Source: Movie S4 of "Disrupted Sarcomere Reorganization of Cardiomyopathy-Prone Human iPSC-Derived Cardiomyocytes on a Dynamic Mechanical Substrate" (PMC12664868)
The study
The authors culture human iPSC-derived cardiomyocytes, wild-type or lacking BAG3 (a gene linked to dilated cardiomyopathy), on shape memory polymer substrates. They ask how a changing mechanical environment affects myofibril structure and contractile behaviour.

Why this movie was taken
It is one of four recordings (wild-type or BAG3-/-, static or dynamic substrate) made for motion-tracking analysis of single cells. This one should be a BAG3-/- cardiomyocyte on the dynamic substrate: polymer pre-stretched to 40% strain, seeded at 30 °C for 48 h, then warmed to 37 °C to trigger shape recovery. Functional recordings were made 24 h after triggering. Single panel, brightfield, no fluorescent marker. The methods give 41 frames per second for 10 s; this file has 293 frames, so its real duration is uncertain. No clock or scale bar is visible.

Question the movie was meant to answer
Does the single cell show contractile motion, and if so, with what rate, speed and regularity?

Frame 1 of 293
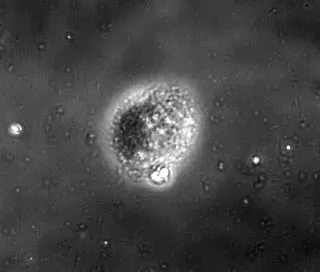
The system is a single human iPSC-derived cardiomyocyte, probably BAG3-/-, that attached to a shape memory polymer and then had that substrate recover its shape beneath it. In a working cardiomyocyte, membrane depolarization admits calcium, the sarcoplasmic reticulum releases more, and myosin pulls on actin in the sarcomeres until calcium is pumped away and the cell relaxes. Immature iPSC-derived cells often pace themselves. BAG3, with its Hsp70 partners, is known to clear and refold load-damaged sarcomere proteins at the Z-disc, so its loss could weaken or disorganize contraction, especially after a mechanical change. The recording asks whether this cell still beats, how fast and how regularly.

Here the cell sits alone, with no neighbour to pace it, so any beat should arise within it. It is compact and rounded rather than elongated, which suggests limited spreading and myofibrils without one dominant axis. Dense granules, probably mitochondria, vesicles and other organelles, fill the cytoplasm and can serve as natural motion markers; no striations are resolved. The refractile paired body at its margin may be a bleb or attached debris. One frame cannot tell whether the cell is relaxed or contracted.

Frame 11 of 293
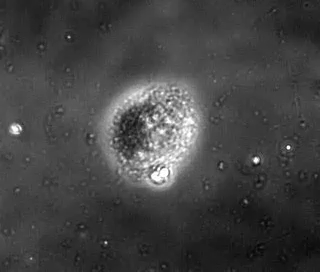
The cell shows no clear beat over this interval. Its outline stays put and the cytoplasmic granules hold nearly the same pattern, with none of the coordinated inward pull that sarcomere shortening would produce. If the stated 41 frames per second applies, only about a quarter of a second has passed. Spontaneously beating iPSC-derived cardiomyocytes commonly rest for longer than that between beats, so the cell may simply be in diastole, with cytosolic calcium low and most crossbridges detached. This stillness cannot yet be put down to BAG3 loss or to the substrate change.

The paired body at the margin keeps both its lobes and its place throughout. Granule contrast settles slightly over these first frames, but the cell-free substrate settles with it, so nothing here reports myofibril force.

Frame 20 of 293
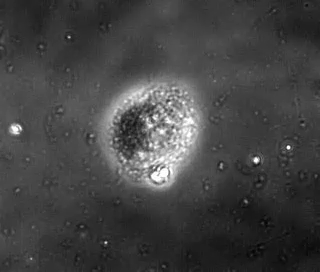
The cardiomyocyte is still mechanically quiet. Its margin and the granules in its interior keep their relative positions, and no displacement builds up and then reverses as it would in a twitch. At the nominal frame rate, the recording has now covered just under half a second. In other iPSC-derived cardiomyocytes, a contraction and relaxation typically last several tenths of a second, so a strong beat starting early in this stretch should have shown at least its shortening phase. The cell is therefore probably resting between beats, though a quiescent cell, or one whose myofibrils pull too weakly to move the granules, would look the same.

The slight changes in granule contrast near the margin have no shared direction and are no larger than frame-to-frame flicker. The paired body stays in place with both lobes distinct, giving no sign that the cell is pulling on it.

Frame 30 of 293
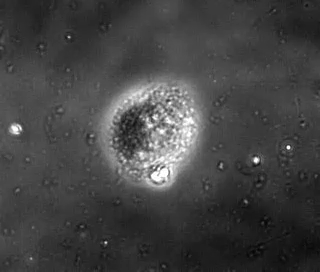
The cardiomyocyte still produces no recognizable beat. Its margin holds, and the granules deep in the cytoplasm keep their spacing, so no coordinated shortening and relengthening is passing through the cell. Some granules toward the side of the cell away from its dark region change contrast slightly, without a common direction. This could be small organelle jitter or a slight focus change, and is not evidence of sarcomere force.

The quiet period now lasts about 0.7 s at 41 frames per second, or about 1 s if the file spans the full 10 s. A steady, vigorous rhythm much faster than 60 to 85 beats per minute is therefore unlikely in this stretch. Slower pacing remains possible: iPSC-derived cardiomyocytes often beat at 30 to 60 per minute, their membrane drifting gradually toward threshold during diastole. A quiescent or very weakly contracting cell also remains possible.

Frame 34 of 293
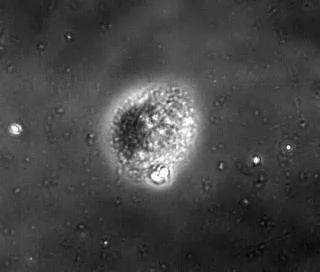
The cardiomyocyte begins a contraction. Through frame 32 its interior is at rest; at frames 33 and 34 the granules start moving together toward the cell centre. Those on the side away from the paired body move most, by a little over half a percent of the cell's diameter on average, and those in the dark region are drawn inward too. The narrow dark streak at that region's border sharpens as the granules shift. The nearby substrate marks hold still, and drift would carry everything one way rather than converge, so internal shortening is the better reading.

Calcium release has probably just engaged myofibrils around the cell body, whose crossbridges pull the soft, organelle-filled interior inward before the attached edge gives noticeably. Most of this displacement develops within two frames, about 0.05 to 0.07 s, a fast rise for an immature cardiomyocyte. A twitch should now peak and then reverse; that return would settle the matter.

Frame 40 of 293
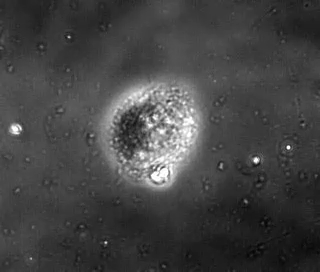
The cardiomyocyte completes most of its first visible twitch. The granules reach their greatest inward displacement at frames 35 to 36, about 1% of the cell's diameter where they move most, and then go back the way they came. The displacement has roughly halved by frame 38, and about three quarters of it is gone by frame 40. The softening of the dark streak belongs to this relaxation.

At the nominal rate the cell goes from onset to this point in about 0.17 s (0.24 s if the file spans 10 s). That sequence fits calcium-activated crossbridges shortening the myofibrils, then detaching as SERCA and sodium-calcium exchange clear calcium and elastic elements such as titin restore length. The pull comes from several sides of the cell toward its centre, so it is not a tug on one organelle cluster. The outer margin and paired body move far less than the interior, probably because adhesions hold the edge. One twitch gives no rate, and its small size cannot be blamed on BAG3 loss.

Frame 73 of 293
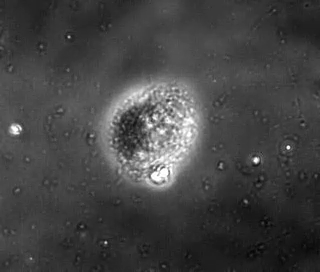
The cardiomyocyte finishes relaxing and then rests. The last quarter of the twitch fades over the next two to four frames, returning the granules almost to their starting places, so the whole cycle from the onset at frame 33 takes roughly 0.2 to 0.35 s. From about frame 45 to 73 the granules and margin show no further coordinated movement, about 0.7 s at the nominal rate or 1 s if the file spans 10 s.

This is the diastolic interval: cytosolic calcium is presumably low, few crossbridges are attached, and the membrane of a self-pacing cell would be drifting back toward threshold. The recoil shows that the displacement was elastic rather than a lasting organelle rearrangement. Small changes of granule contrast occur without a shared direction and need no contractile explanation. With one beat so far, rate and regularity remain open, and nothing here isolates an effect of BAG3 loss.

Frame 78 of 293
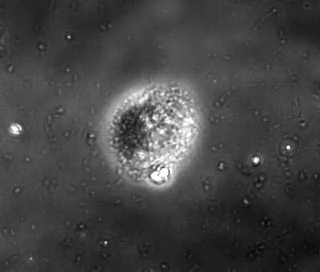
The cardiomyocyte begins a second contraction. It is still at rest through frame 76; at 77 and 78 the granules move again toward the cell centre, led as before by those on the side away from the paired body, and by 78 the displacement approaches the size of the first beat. The substrate marks stay in place, so drift does not explain it.

The same part of the cell moving in the same direction means the same myofibrils are probably being reactivated by another calcium release. The cell is isolated, so the trigger most likely arises within it, from a membrane that depolarizes slowly between beats or from its calcium stores. The two onsets, near frames 33 and 77, are about 44 frames apart: 1.1 s at 41 frames per second, or 1.5 s if the file spans 10 s, giving 40 to 56 beats per minute. One interval cannot yet show regularity.

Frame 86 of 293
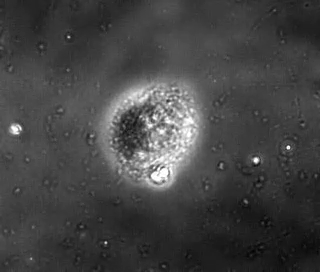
The cardiomyocyte's second contraction peaks and relaxes. The granules are drawn furthest inward at frames 79 to 81, again by about 1% of the cell's diameter where they move most, then head back outward. About half the displacement is gone by frame 83 and roughly two thirds by 86. Granules toward the opposite margin and in the dark region take part, so the shortening involves most of the cell body, with the largest movement still on the side away from the paired body.

The short plateau and somewhat slower return than in the first beat suggest that crossbridges release a little later this time, though a few frames' difference is close to what the recording resolves. The edge and paired body still move much less than the interior, so the force is probably spent deforming the soft cell body and is resisted by the adhesions. With a second shortening and return at the same site, a real, weak, self-generated beat is now the best reading.

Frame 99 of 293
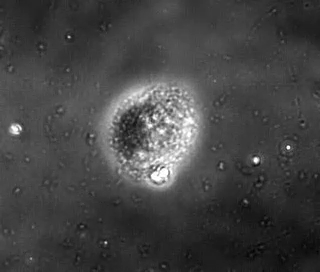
The cardiomyocyte completes its second relaxation and rests. The remaining third of the displacement fades over the first few frames, by about frame 90, and the granules then keep nearly their resting arrangement to frame 99. No sudden change interrupts this; the margin, dark region and paired body hold still.

The tail of the relaxation is gradual, as expected when calcium removal slows toward its resting level and the last crossbridges detach. The cell has now twice shortened and recovered, which favours contraction over organelle jitter, since jitter would not return the whole interior to its starting places. About 0.2 to 0.3 s of diastole has passed. If the cell paces itself at the spacing of the first two beats, the next onset would be due near frame 121.

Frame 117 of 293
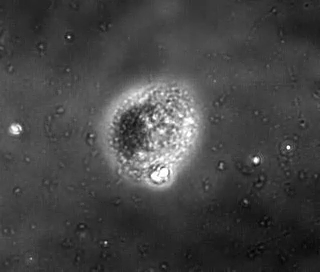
The cardiomyocyte rests until frame 116 and begins a third contraction in the last frame of this interval. From 99 to 116, about 0.4 s at the nominal rate, granules beside the dark region and near the opposite margin keep their places. At 117 the interior moves toward the centre again, already by close to half of what the earlier beats reached, with no matching change in the substrate.

The onset comes about 40 frames after the one at 77, slightly sooner than the first interval of 44. That is 1.0 s at 41 frames per second or 1.4 s if the file spans 10 s, so the rate so far is about 42 to 59 beats per minute. A timing this close to the last, in a cell with no neighbour, fits an internal pacemaker, whose threshold can be reached a few tens of milliseconds earlier or later from beat to beat.

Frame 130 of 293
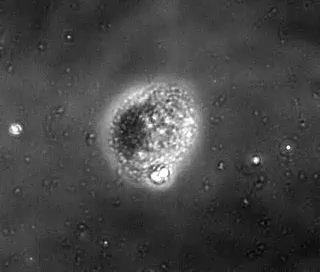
The cardiomyocyte carries out its third contraction and relaxes. The granules keep moving inward to frames 119 to 121, hold there briefly, and are almost back at their resting places by 125 to 126. The peak displacement is about a fifth smaller than in the first two beats and takes one or two frames longer to reach.

The slower, smaller rise could mean that a little less calcium was released, or that the myofibrils were recruited less synchronously; the movie cannot tell which, and the difference is small for so weak a motion. The return is as complete as before. At frame 129 the granules and the empty substrate change texture together, a video-encoding refresh that has nothing to do with the cell. Three beats with two intervals of about 44 and 40 frames now support a spontaneous rhythm of roughly 1 to 1.4 s per beat.

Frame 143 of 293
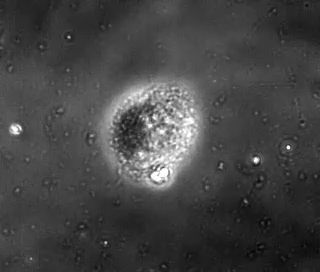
The cardiomyocyte is in diastole. Its granules keep their resting arrangement through the whole interval, about 0.3 s at the nominal rate (0.45 s if the file spans 10 s), with no shared inward movement; the margin and paired body do not move. Small changes in granule contrast continue, and the empty substrate shows the same settling, so they are not contraction.

The third relaxation was already complete, so the quiet here is the cell waiting between beats: SERCA has presumably refilled its stores and the membrane is moving back toward threshold. Rest takes up most of each cycle in this cell, with the visible twitch occupying roughly a quarter of it. The next onset, at the spacing seen so far, would be due around frames 157 to 161.

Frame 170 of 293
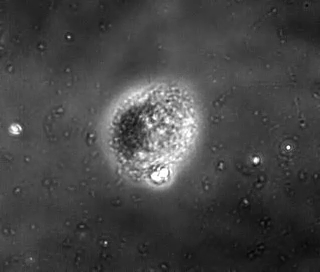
The cardiomyocyte beats a fourth time, within the expected window. The interior rests until frame 158, begins moving inward at 159, reaches its furthest point at 161 to 162, and is back near rest by 167. The pattern is the same as before: the granules converge on the cell centre, most strongly from the side away from the paired body, and then recoil.

The onset falls about 42 frames after the third, or 1.0 to 1.4 s. The whole cycle of shortening and return takes about 8 frames, 0.2 to 0.3 s, and the displacement is again near 1% of the cell's diameter where it is largest. Full recoil after each beat argues against motor-driven organelle steps, which would leave them displaced. The cell is therefore most likely pacing itself, with functional calcium cycling and at least some working myofibrils. Its rate is near 57 to 60 beats per minute at the nominal frame rate, or about 41 to 43 if the file spans 10 s.

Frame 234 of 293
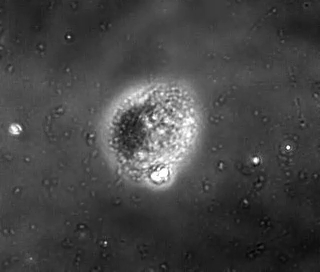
The cardiomyocyte beats a fifth time in this interval and starts a sixth at its end. After resting from about frame 168, the granules move inward from 195, peak at 197 to 198 and return to rest over the next six to seven frames. The cell then rests again until frame 234, when the interior makes its first small inward shift.

The onsets lie about 36 and 39 frames apart, compared with 44, 39 and 42 for the earlier intervals. So the cycle is roughly regular but wanders by several frames, as a lone self-pacing cell with no coupled neighbours to average out its fluctuations might do. The fifth beat is close to the others in size and duration. The margin and paired body again move far less than the interior. Rest between beats is complete, so there is no sign of sustained contracture or fused twitches.

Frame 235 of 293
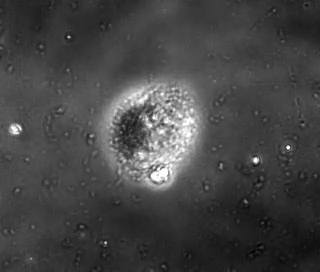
The cardiomyocyte is in the fast rising phase of its sixth contraction. In this single frame step, about 25 to 35 ms, the interior's inward displacement roughly triples. Granules along the inner border of the dark region and in the neighbouring cytoplasm draw into short oblique streaks as they are pulled toward the cell centre. The margin moves little, and the substrate marks hold still.

Most of the shortening in each beat develops in such one- or two-frame jumps, so calcium release probably activates the myofibrils across the cell body nearly at once rather than as a slow wave; a wave crossing a cell in one frame would not be resolved here. The streaking may come from granules moving or tilting while the frame is exposed. This step catches systole as it happens.

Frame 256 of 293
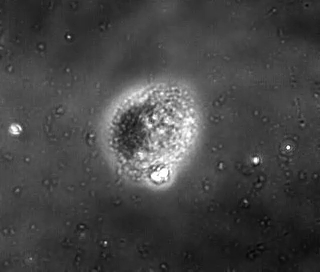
The cardiomyocyte completes its sixth twitch and rests. The granules reach their furthest inward point at frames 236 to 237, are about halfway back by 239, and are near their resting places by 241 to 242. The oblique streaks beside the dark region fade over the same frames into rounder, separate granules. The interior then stays quiet to frame 256.

The streaks thus mark the shortened state and disappear as crossbridges detach with falling calcium. From onset to near-complete return the beat takes about 8 frames, 0.2 s at the nominal rate or 0.27 s if the file spans 10 s, matching the earlier ones. A fast rise and a more gradual return is the usual asymmetry of a cardiac twitch, with relaxation limited by calcium removal and crossbridge detachment. The interior recoils fully while the edge and paired body barely move, so elastic restoring force within the cell is intact.

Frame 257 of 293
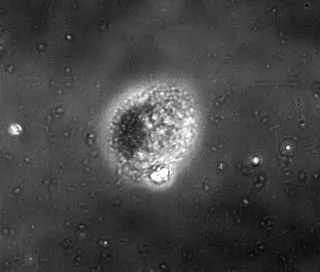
The cardiomyocyte shows no contraction across this single frame step, about 25 to 35 ms. It is in the middle of its rest between beats: the bright granules beside the dark region and in the central cytoplasm keep their positions, and the cell margin and paired body do not move. Only fine texture changes, and the empty substrate takes on new texture in the same frame. This is most likely a video-encoding refresh like the one at frame 129; myofibrils could not alter cell-free polymer that way while leaving its marks in place.

The contrast with the beats is useful. In a beat the granules move inward over several frames and return while the substrate stays unchanged; here the whole field changes at once and the granules go nowhere. The step adds nothing about rate or BAG3 loss.

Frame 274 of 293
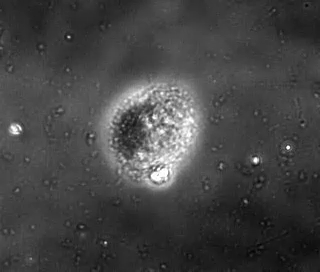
The cardiomyocyte remains in diastole over this interval, about 0.4 s at the nominal rate (0.6 s if the file spans 10 s). Its granules make no shared inward movement, and the margin and paired body stay fixed. Slight changes of granule contrast gradually fade, in step with the empty substrate, so they follow the refresh at frame 257 rather than any myofibril activity.

The rest has lasted since about frame 242, roughly 0.8 to 1.1 s, as long as the pauses before. A stable resting state between twitches suggests that calcium leak from the stores is not setting off visible extra contractions, though small calcium events below the threshold for movement would not show. The next onset would be due around frames 270 to 278.

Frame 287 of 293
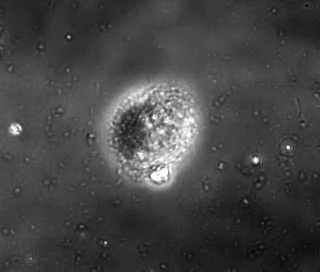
The cardiomyocyte beats a seventh time. It is at rest through frame 275, moves inward at 276, and reaches its furthest point at 277 to 279, among the strongest of the recording. It has relaxed halfway by 281 and most of the way by 284. The granules again converge on the cell centre, mainly from the side away from the paired body, while the substrate marks hold still.

The onset comes about 42 frames after the sixth, 1.0 s at the nominal rate or 1.4 s if the file spans 10 s. The beat is as large as the first, so the cell shows no run-down over these seven cycles: calcium release, crossbridge cycling and relaxation continue at much the same strength. The motion stays small, about 1% of the cell's diameter at most, and the edge moves less still. Poor spreading, few or disordered myofibrils, and BAG3 loss could each contribute; this one cell cannot separate them.

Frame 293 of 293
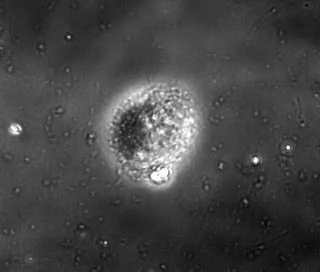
The cardiomyocyte ends the recording at rest. The last traces of the seventh relaxation have faded, and from frame 287 to 293 there is no coordinated movement of granules, margin or paired body. These frames span only about 0.15 to 0.2 s, well short of the next expected beat, so the quiet is ordinary diastole.

Over the whole movie the cell contracts seven times, with onsets near frames 33, 77, 117, 159, 195, 234 and 276. The six intervals run from about 36 to 44 frames, mean 40, which is 61 beats per minute at 41 frames per second or about 44 if the file spans 10 s. The beats are regular to within about 7%, and each moves the interior inward and back by no more than about 1% of the cell's diameter. The cell's pacemaking, calcium cycling and crossbridges therefore work, and the visible limitation is the small amount of shortening. More wild-type and static-substrate cells would be needed to say whether BAG3 loss or shape recovery matters.

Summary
This single iPSC-derived cardiomyocyte, probably BAG3-/-, beats weakly and on its own. Seven times its granules move together toward the cell centre and return, with onsets near frames 33, 77, 117, 159, 195, 234 and 276. At 41 frames per second these fall at about 0.8, 1.9, 2.9, 3.9, 4.8, 5.7 and 6.7 s; if the file spans 10 s, at about 1.1 to 9.4 s. The largest movement is on the side away from the paired body, but the pull converges from all around the cell.

With no neighbour touching it, the cell presumably paces itself. In cardiomyocytes generally, depolarization triggers calcium release, crossbridges shorten sarcomeres, and calcium removal lets them relax. Here the inward pull develops in about two to four frames and the return takes about five to nine, so a beat lasts roughly 0.2 to 0.3 s at the nominal rate (up to 0.4 s if the file spans 10 s). The interior is then quiet until the next beat. The granules move by about 1% of the cell's diameter at most, and the edge and paired body less. Changes at frames 129 and 257 affect cell and empty substrate alike and are encoding refreshes.

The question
The movie answers most of it: the cell contracts, with a measurable rate and regularity. The six intervals range from 36 to 44 frames, mean 40, or about 61 beats per minute at 41 frames per second and about 44 if the file spans 10 s. They vary by about 7%. Converging motion that reverses each time, uneven spacing and a still substrate argue against drift, focus change or an encoding rhythm. The true frame rate is unverified and there is no scale bar, so absolute speed cannot be given. One cell cannot show an effect of BAG3 loss or substrate recovery.

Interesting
First, the shortening is small and stays mostly inside the cell. This cell is compact, whereas the cells in the paper's other three recordings are spread or angular. Myofibrils may be few or poorly anchored, or the adhesions may resist their pull. I am confident of the pattern, not of the cause. Traction force microscopy, with sarcomere and adhesion staining, would separate these.

Second, the intervals wander more than in the other three recordings, by about 7% against 2 to 5% measured the same way. This could be ordinary variability of an uncoupled cell, since isolated human stem-cell-derived cardiomyocytes differ widely in beat interval (PMC8178324), or less stable calcium handling. Confidence is low with six intervals. Longer recordings with calcium or voltage dyes in both genotypes would test it.

Third, the twitch is brief: about 5 frames at half height, against 9 and 7 in the two wild-type cells and 4 in the other BAG3-/- cell, which beats about 2.6 times faster than this one. It is close to sarcomere-level timings reported for unpaced cells, about 0.15 s contracting and 0.13 s relaxing (PMC6485312), but shorter than most whole-cell video measurements (PMC3984432). A shorter calcium transient or fewer engaged crossbridges could do this, and so could poor spreading or the detection limit for such small motion. With one cell per condition this is only a lead; calcium imaging and many tracked cells would decide it.

